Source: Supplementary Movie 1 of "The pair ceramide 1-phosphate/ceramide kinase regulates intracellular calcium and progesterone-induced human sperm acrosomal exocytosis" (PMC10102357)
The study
The authors ask whether the sphingolipid ceramide 1-phosphate (C1P) and the enzyme that makes it, ceramide kinase, play a part in calcium signalling and acrosome exocytosis in human sperm.

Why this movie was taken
It follows one live, capacitated human sperm, fixed in place on a poly-L-lysine coverslip, before and after 10 µM C1P is added to medium containing 2 mM CaCl2. The cell is loaded with Fluo-3 AM, a dye that is brighter when intracellular calcium is higher. Pseudocolour runs from black (low) to red (high). Single panel, widefield fluorescence, 40x objective. The printed clock runs from 0 to 275 s; the caption gives 2 frames per second. A "C1P" label is printed in later frames. The paper's figure marks head and midpiece; the first and last frames do not. No scale bar is visible in these frames.

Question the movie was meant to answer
Does intracellular calcium in a single sperm change after C1P is added, and if so, when and where in the cell?

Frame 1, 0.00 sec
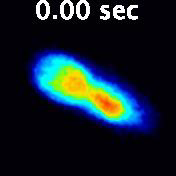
This human sperm keeps its calcium machinery in separate places: a head with the nucleus capped by the acrosome, a neck with a membrane store (the redundant nuclear envelope), a midpiece packed with mitochondria, and a flagellum. In human sperm generally, calcium enters through plasma membrane channels, including CatSper in the flagellum, and can be released from the acrosome and neck stores, while pumps keep the cytosol low at rest. A sufficient rise in the head drives fusion of the outer acrosomal membrane with the plasma membrane, and capacitation makes the cell competent for this. Ceramide kinase makes C1P from ceramide; here C1P will be supplied directly, with external calcium available, to test whether it moves calcium and where a rise begins.

The cell is now at its baseline, before C1P. Fluo-3 is strongest in the narrow midpiece, nearly as strong in the rear of the head next to the neck, and weaker toward the front of the head, where the acrosome lies; the rest of the flagellum is barely detected. This pattern need not be a calcium gradient, because Fluo-3 is not ratiometric and the midpiece may simply hold more dye, partly perhaps in mitochondria. Later changes within each region will therefore be more informative than this starting difference.

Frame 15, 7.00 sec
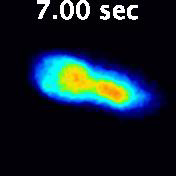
The sperm is beating while its head stays anchored, and it shows no sustained calcium change, still without C1P. Head and midpiece swing together about the attachment, the head turning through about 13 degrees and the midpiece through about 15, so the force of the flagellum reaches the whole front of the cell and the neck bends little. By 7 s the midpiece lies at its shallowest so far. This shows that the cell is alive and has ATP for the flagellar dyneins. Two frames per second is probably too slow to resolve the beat, so its frequency cannot be read here.

Midpiece Fluo-3 falls and recovers within a second or two: it is bright at 0, 3, 5 and 6 to 6.5 s, mostly on the steep side, and dim and blunt at 2 and 4.5 s. The start of the flagellum fades and returns with it, while the rear of the head stays nearly steady. Motion blur, or tilt out of focus, explains this better than calcium oscillations. The head is therefore the more reliable place to detect a response; in the midpiece, only a rise outlasting these swings would be convincing.

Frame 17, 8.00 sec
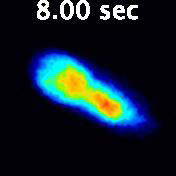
The beating flagellum swings the midpiece back to a steeper angle in about half a second, with little further movement by 8 s, and the cell is still at its pre-C1P baseline. The head turns in the same direction, so this stroke again pivots much of the cell instead of bending it only at the neck. The attachment holds the head in place but probably lets it swivel, as force from the flagellum reaches it through the stiff connecting piece.

Midpiece Fluo-3 jumps at 7.5 s and partly falls back by 8 s, while the rear of the head barely changes and the acrosomal region stays dim. A local calcium pulse cannot be excluded, but a midpiece passing through better focus or moving less during the exposure is likelier. The brightest moment comes just before the steepest angle, so angle alone does not set the signal.

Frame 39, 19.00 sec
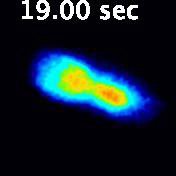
The sperm keeps beating at its pre-C1P baseline, with no lasting calcium change. It reverses almost every half second, swinging to the steep side at 11, 12, 13.5, 15, 16 and 17 s and to the shallow side in between, with the head swivelling alongside. A full there-and-back swing therefore takes a second or less, and sampling this coarse may miss whole cycles of a faster beat. Sustained beating shows that the flagellar motor still has ATP, and the anchored head is not slipping.

Midpiece Fluo-3 tends to be higher on the steep side, but angle is a poor guide: the dimmest, bluntest profile, at 9 s, is close to the steep side, and the midpiece is bright on the shallow side at 14.5 s. It rises and falls closely with the start of the flagellum beyond it, as expected if motion during the exposure or tilt out of focus sets both. Calcium pulses linked to the beat cannot be excluded, but the rear of the head varies only slightly and the acrosomal region stays low, so nothing is spreading forward.

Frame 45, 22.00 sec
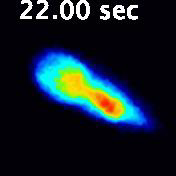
The sperm swings its midpiece back to the steep side and is found there in three successive samples, still at its pre-C1P baseline. After a partial swing and return, the midpiece is steep by 21 s and barely shifts through 22 s, with the head turned the same way. The flagellum may have paused at the end of its stroke, or successive exposures may have caught similar phases of a faster beat.

Midpiece Fluo-3 stays high through that second, along with the start of the flagellum. It was also bright at 19.5 s and dimmer and broader at 20 s, at nearly the same angle, which again points to sharpness, set by motion and focus, more than to angle. A small midpiece calcium rise remains possible, but similar brightness came and went before. The rear of the head is nearly steady and the acrosomal region remains low, so no rise is spreading forward.

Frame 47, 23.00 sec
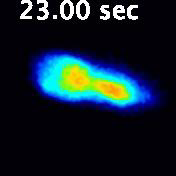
The sperm ends its hold on the steep side and swings the midpiece back to a shallower angle, still at its pre-C1P baseline. The midpiece remains steep at 22.5 s, then swings within the next half second, with the head turning the same way. Dynein-driven bending has therefore moved the cell on from that position, whether it was a true pause or repeated sampling of one beat phase.

Midpiece Fluo-3 falls in two steps, and the first comes before the large change in angle: at 22.5 s the midpiece is already dimmer and the start of the flagellum less distinct. The flagellum probably began moving or tilting out of focus before the midpiece swung visibly, although the decay of a small local calcium rise would look similar. Either way, the brightness seen from 21 to 22 s did not last. The rear of the head stays nearly steady and the acrosomal region low, so no rise spread forward.

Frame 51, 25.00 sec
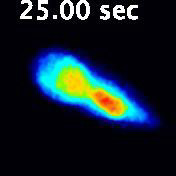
The sperm again reverses its midpiece between consecutive samples, still at its pre-C1P baseline: it is steep at 23.5 s, shallow at 24 s, then steep again at 24.5 and 25 s, with the head swivelling alongside. It was already reversing this fast before 19 s, so the motor has not changed pace. Because half-second sampling can miss whole cycles, repeated sampling of a faster beat is a plausible explanation for the apparent hold at 21 to 22 s, though a brief pause is still possible.

Midpiece Fluo-3 rises and falls with these reversals, and the start of the flagellum shows better on the steep side. Angle is again not the whole story, since the midpiece is brighter at 24 s than at 23 s in nearly the same position. The peak at 25 s barely exceeds those at 23.5 and 24.5 s, so motion and focus remain likelier than calcium pulses. The rear of the head is nearly steady and the acrosomal region stays low, giving no sign of a calcium rise moving forward.

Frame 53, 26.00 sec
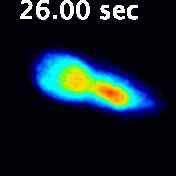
The sperm holds its midpiece on the steep side for one more sample, then swings it to a shallower angle between 25.5 and 26 s, still at its pre-C1P baseline. The head swivels the same way, so the stroke again turns much of the anchored cell about its attachment. The steep position at 24.5, 25 and 25.5 s resembles the apparent hold at 21 to 22 s, and either a short pause or repeated sampling of one phase of a faster beat could produce it.

Midpiece Fluo-3 is slightly more extensive at 25.5 s and weaker at 26 s, when the start of the flagellum also fades. The midpiece nevertheless stays narrow and fairly bright at its new angle, which supports sharpness mattering more than angle. The rear of the head changes only within its usual flicker and the acrosomal region stays low, so there is no sustained or forward-spreading calcium rise.

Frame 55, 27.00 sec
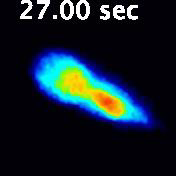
The sperm keeps its midpiece on the shallow side through 26.5 s, then swings it to a steeper angle by 27 s, still at its pre-C1P baseline. The head swivels the same way, so the flagellum continues to turn the anchored cell about its attachment.

Midpiece Fluo-3 dips at 26.5 s although the midpiece has hardly changed angle since 26 s, then returns at 27 s to about its earlier level. During the dip the far end of the midpiece looks blunt and spread out, and the start of the flagellum loses its tapered outline, which reappears at 27 s. Dimming together with broadening fits a flagellum moving during the exposure or tilting out of focus better than calcium being pumped out and readmitted within a second, though a small local change remains possible. The rear of the head stays nearly steady and the acrosomal region low, so no rise persists or spreads forward.

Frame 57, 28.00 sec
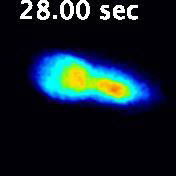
The sperm swings its midpiece from the steep toward the shallow side in two similar steps, passing an intermediate position at 27.5 s, still at its pre-C1P baseline. The head swivels with it, so the anchored cell again turns largely as one piece. Earlier swings were often complete between consecutive samples. This one may be slower, or the half-second sampling may have caught different phases of a faster beat, so it is not evidence that the flagellar motor has changed pace.

Midpiece Fluo-3 declines with each step, and the neck is also somewhat weaker by 28 s. The start of the flagellum loses its clear taper at 27.5 s and stays blunt, as expected if it is moving or tilting out of focus; a small fall in local calcium is possible but unnecessary to explain this. The rear of the head dips slightly and recovers, within its usual flicker, and the acrosomal region stays low, so the head shows no calcium response.

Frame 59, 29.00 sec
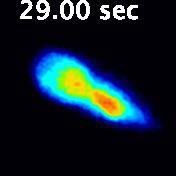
The sperm swings its midpiece back to the steep side, mostly between 28 and 28.5 s with a smaller further turn by 29 s, and it remains at its pre-C1P baseline. The head swivels with it, as in earlier strokes. This return is largely complete within one sample, whereas the preceding swing took two, which supports uneven sampling of a continuing beat over a slowing motor.

Midpiece Fluo-3 recovers by 28.5 s and stays similar at 29 s, while the start of the flagellum regains its taper, as expected if both come back into focus or move less during the exposure. The neck also brightens in steps, reversing its dip at 28 s. A small release from the neck store could contribute, but the rear of the head changes little in strength and the acrosomal region stays low, so no calcium rise is spreading forward.

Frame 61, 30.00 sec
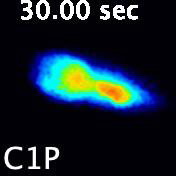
C1P is marked as added at 30 s, and the sperm shows no calcium response in that first labelled sample. The label is absent at 29.5 s, so the lipid has had half a second at most. It must still mix through the medium and reach the cell, and probably partition into the plasma membrane or act on a surface target, so no change this early says nothing about whether C1P works.

The flagellum swings the midpiece to the shallow side, mostly before the label appears, with a small further turn by 30 s and the head swivelling alongside. Midpiece Fluo-3 eases slightly but stays narrow and strong. The rear of the head is at the low end of a slow fade: steady from second to second, its bright core has shrunk by roughly a third since the start, which suggests bleaching or dye loss instead of a calcium rise. The preceding 30 s are therefore a gently falling reference. A response should outlast the beat-linked swings, and any jolt or focus shift from the addition should affect all regions at once.

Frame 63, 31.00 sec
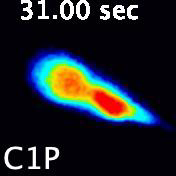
The sperm brightens abruptly within a second of the C1P label, but whether this is calcium is uncertain. Fluo-3 rises partly at 30.5 s and fully by 31 s, in every region: the rear of the head clearly exceeds its earlier flicker, its brighter zone reaches toward the acrosomal region, the neck strengthens, and even the front rim gains a little. The midpiece goes to the top of the display and the start of the flagellum about doubles as the cell swings to the steep side.

A step through all regions at once is what a jolt or focus shift from the addition would give. The paper's two companion cells step up in exactly these two samples, and in one of them the distal flagellum dims as the body brightens while a neighbouring cell's outline shifts, as expected if the focal plane or the coverslip moved. Lamp brightening alone would not dim the flagellum. A very fast, simultaneous calcium entry remains possible, perhaps mixed with the disturbance, and this cell cannot separate influx from store release.

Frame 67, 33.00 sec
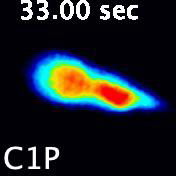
The sperm keeps the brighter signal rather than dropping straight back, but a flat plateau does not yet prove a calcium response. The rear of the head holds the Fluo-3 level reached at 31 s through every sample to 33 s, the neck stays strong and the signal from the whole cell is level. The flagellum swings the midpiece to the shallow side by 32.5 s and slightly back by 33 s. Before C1P the midpiece usually dimmed in that position; now its core shrinks a little but stays at the top of the display, so the beat angle cannot account for the whole jump.

The two companion cells also hold a flat plateau through these samples. Calcium entry or release balanced by pumps and mitochondrial uptake could do this, but so could a lasting focus shift from the addition, and display saturation hides any further midpiece rise. The front rim, over the acrosomal region, remains lower than the rest of the head. Continued swinging shows the flagellar motor still works at this higher signal.

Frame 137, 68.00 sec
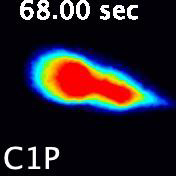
The sperm now mounts its main calcium response, a large rise that begins about 10 s after the C1P label. Fluo-3 first eases slightly at 36.5 s, when the two companion cells dip too, so that dip is probably optical. Between 40 and 40.5 s the neck, rear head and start of the flagellum then jump together, and rear head and neck reach the display's ceiling by about 42 s. The midpiece, already near the ceiling, may have crept up from 39.5 s. A slower climb follows to a maximum between about 50 and 55 s: the acrosomal region keeps brightening, although its front rim stays lower. By 68 s the area at the ceiling has shrunk by about an eighth.

Neither companion cell makes this second rise, so it belongs to this sperm and is the strongest evidence for calcium here. Channel entry, perhaps amplified by store release, is probably outpacing pumps. No starting region can be resolved at half-second sampling with the midpiece near saturation.

The wide swings stop before this rise. The midpiece last swings at about 36 s and then keeps its angle within about 1 degree in nearly every sample, so the large calcium rise did not start the stillness. The earlier step, the addition itself or firmer adhesion could have.

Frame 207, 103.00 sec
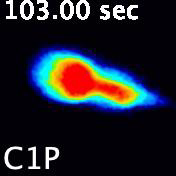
The sperm is slowly coming down from its calcium peak but remains well above baseline more than 70 s after C1P. Fluo-3 recedes gradually: the front of the head, over the acrosome, loses ground in small steps, and the midpiece core narrows until by 97 to 103 s its far part falls just below the display's ceiling. The rear head stays at the ceiling over a smaller area, so its own decline may be partly hidden.

Plasma membrane pumps and exchangers, perhaps with mitochondrial uptake, are probably beginning to outpace entry and release. Bleaching or dye loss could produce a similar slow fade, and the cell was already fading slightly before C1P. The front of the head fades without an abrupt loss, so nothing here marks acrosomal exocytosis.

The midpiece keeps its angle within 1 to 2 degrees in every half-second sample, against swings of nearly 20 degrees before C1P, so wide swinging has stopped and sparse sampling does not explain it. High calcium could help hold the flagellum still, but the swings ended before the main rise, and firmer adhesion to the glass could do the same. The distal flagellum is not visible, so small movements there cannot be excluded.

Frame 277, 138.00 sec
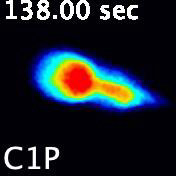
The sperm continues its slow calcium decline, and the head is now holding more of the response than the midpiece, having overtaken it at about 104 s. Midpiece Fluo-3 slips below the display's ceiling in small steps: by about 120 s only small spots remain there, and by 132 s none. It re-enters its pre-C1P range by about 135 s. The rear head stays at the ceiling, but over a shrinking area. Before C1P the midpiece was the brighter of the two, so this reversal suggests that calcium rose proportionally more in the rear head or is being cleared more slowly there. Mitochondrial uptake or stronger extrusion along the midpiece could contribute. Uniform bleaching alone would not reverse the order, although dye loss confined to the midpiece or a lasting tilt of it out of focus could.

Over the acrosome, the signal recedes gradually with no abrupt loss, so exocytosis is still not evident, though this dye does not report it directly. The midpiece angle stays constant within about 1 to 2 degrees in every half-second sample, so wide swinging has not resumed.

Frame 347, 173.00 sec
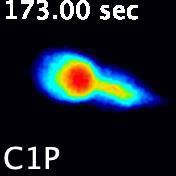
The sperm is still dimming slowly, and the rear head is now visibly joining the decline that display saturation had partly hidden. Its area at the ceiling shrinks in small steps to a compact core by 173 s, with some of that core just below the maximum. The midpiece falls in parallel, most at its far end, and is now below its own pre-C1P level; the start of the flagellum drops under its baseline too. More than 140 s after C1P the rear head remains the strongest region and is still above baseline, so the reversal of the starting order persists.

Plasma membrane pumps and exchangers are probably removing calcium faster than entry and release supply it. Extrusion need not explain a midpiece dimmer than at rest, however, so bleaching, dye loss or lost focus is probably adding to the decline there. Fluo-3 over the acrosome also recedes without an abrupt loss, giving no sign of exocytosis. The midpiece keeps the same angle, so wide swinging has not returned.

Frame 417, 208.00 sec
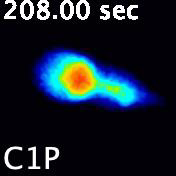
The sperm keeps dimming in one slow, smooth decline, and the rear head has now come off the display's ceiling, so its decline can be read directly. Its saturated core fades gradually and is just below the maximum by 196 to 208 s. With saturation gone, the rear head is still clearly the strongest region almost 3 min after C1P, which makes the reversal of the baseline order firmer.

Fluo-3 in the neck and midpiece falls well below its pre-C1P level, leaving a small brighter patch in the midpiece separated from the head by a weaker neck. The neck store is therefore not visibly sustaining a local high signal, although this thin region also holds little dye. Extrusion may still exceed entry and release in the head, but a flagellar side dimmer than at rest points to bleaching, dye loss or lost focus as well. There is no second rise or oscillation.

The acrosomal region recedes without abrupt loss to about its starting brightness, and the midpiece keeps the same angle, so neither exocytosis nor a return of wide beating is evident.

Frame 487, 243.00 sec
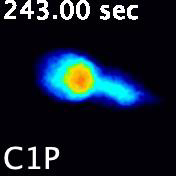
The sperm continues its slow decline more than 210 s after C1P, with the rear head still clearly the strongest region and still slightly above its pre-C1P level. Fluo-3 in its core dims in small steps and the bright zone shrinks a little. In the midpiece, the small brighter patch weakens through about 231 s and is gone by 237 s, leaving neck and midpiece at nearly one level, far below where both began. The midpiece therefore shows no lasting local source of calcium.

Pumps and exchangers may still remove slightly more calcium than enters or is released, but with the midpiece this far below rest, bleaching, dye loss or defocus probably accounts for much of the change there. The persistent head signal could reflect slower clearance, continued supply or more retained dye.

The acrosomal region recedes slightly without an abrupt loss, so exocytosis remains unproven. The midpiece angle stays within about 1 degree in every half-second sample, so wide beating has not returned.

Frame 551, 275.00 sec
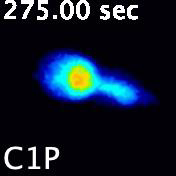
The sperm ends the recording still slowly dimming, without having returned to its resting pattern. The rear head's Fluo-3 core dims and shrinks in small steps and slips just below its pre-C1P level from about 260 s, yet it remains the strongest region 245 s after C1P, whereas the midpiece led at baseline. The midpiece and neck weaken slightly, most clearly at the midpiece's far end, and no further rise appears.

This cell therefore made one large calcium rise, beginning 10 s after the label and peaking some 10 s later, across rear head, neck and midpiece, followed by a decline lasting minutes. Pumps and exchangers probably drive the early part. The end level, below baseline in nearly every region, suggests that bleaching or dye loss also matters; the two companion cells end below their starting brightness too. Display saturation and half-second sampling hid the starting point, and external calcium was present throughout, so entry and store release cannot be separated. One cell without a vehicle control also cannot prove that C1P was the cause.

The acrosomal region fades without an abrupt loss, so exocytosis remains undetected. The midpiece angle stays constant to the last sample, and wide beating does not return.

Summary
A capacitated human sperm keeps calcium low at rest with pumps and exchangers. Surface channels and internal stores can raise it, affecting flagellar bending and, in the head, acrosomal fusion. From 0 to 29.5 s this sperm beat on its anchored head, head and midpiece pivoting together through nearly 20 degrees; midpiece Fluo-3 fluctuated with the beat and the rear head faded slightly. C1P was labelled at 30 s. Every region brightened in one step by 31 s and eased at 36.5 s, but two companion cells stepped and dipped in the same samples, so part of this is probably a disturbance from the addition. Wide swings stopped at about 36 s. Between 40 and 40.5 s a much larger rise began that only this cell shows; rear head and neck reached the display ceiling by about 42 s, and the signal was broadest at about 50 to 55 s, reaching into the acrosomal region. It then declined over minutes, the midpiece leaving the ceiling before the rear head. By 275 s the rear head core was near its starting brightness over a smaller area, while midpiece, neck and acrosomal region were below baseline. Extrusion probably drove the early decline, with bleaching or dye loss adding later. No abrupt loss marked exocytosis.

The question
Partly answered. Calcium very probably rose after C1P was added: Fluo-3 showed no sustained rise before 30 s and, in the main rise from 40 to 40.5 s, 10 s after the label, exceeded every earlier level and stayed high past 103 s. That rise appeared in the same half-second in rear head, neck and start of the flagellum, with the midpiece already near the ceiling, so no starting region can be named; the acrosomal region brightened more slowly, and the rear head led later. The smaller step at 30.5 to 31 s is less secure. One cell without a vehicle control cannot prove that C1P caused the rise, and external calcium leaves entry and store release unseparated.

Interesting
First, the midpiece led at 0 s but fell behind the rear head from about 104 s, below its own baseline from about 135 s, and was far dimmer at 275 s. Midpiece dye loss, mitochondrial change, defocus or lower calcium could explain this. The reversal is clear, its cause uncertain. A ratiometric dye with mitochondrial calcium and potential reporters would test it.

Second, the midpiece swung widely before C1P, stopped at about 36 s and then held its angle within 1 to 2 degrees to the end. I am confident that wide swinging stopped. High calcium is a possible cause, since calcium ionophores cost boar sperm motility (PMC13627754), but the stop came 4 s before the main rise, so only the earlier step could have started it. A companion cell's midpiece settled before C1P, so adhesion is a real alternative. Fast imaging of the whole flagellum with vehicle controls and calcium chelation would test it.

Third, the brightening came in two steps. The first, at 30.5 to 31 s, is shared by all three cells, and in one of them the distal flagellum dimmed as the body brightened, which suggests a focus or coverslip shift, perhaps mixed with fast calcium entry. The second, at 40 s, is specific to this cell and might be delayed entry or store release; ceramide, the precursor of C1P, is reported to raise sperm calcium through ryanodine receptors, CatSper and store-operated channels (PMC12314153). I have low confidence in the first step as calcium and good confidence in the second. Unsaturated imaging with vehicle, calcium-free medium, and channel or store blockers would separate these.

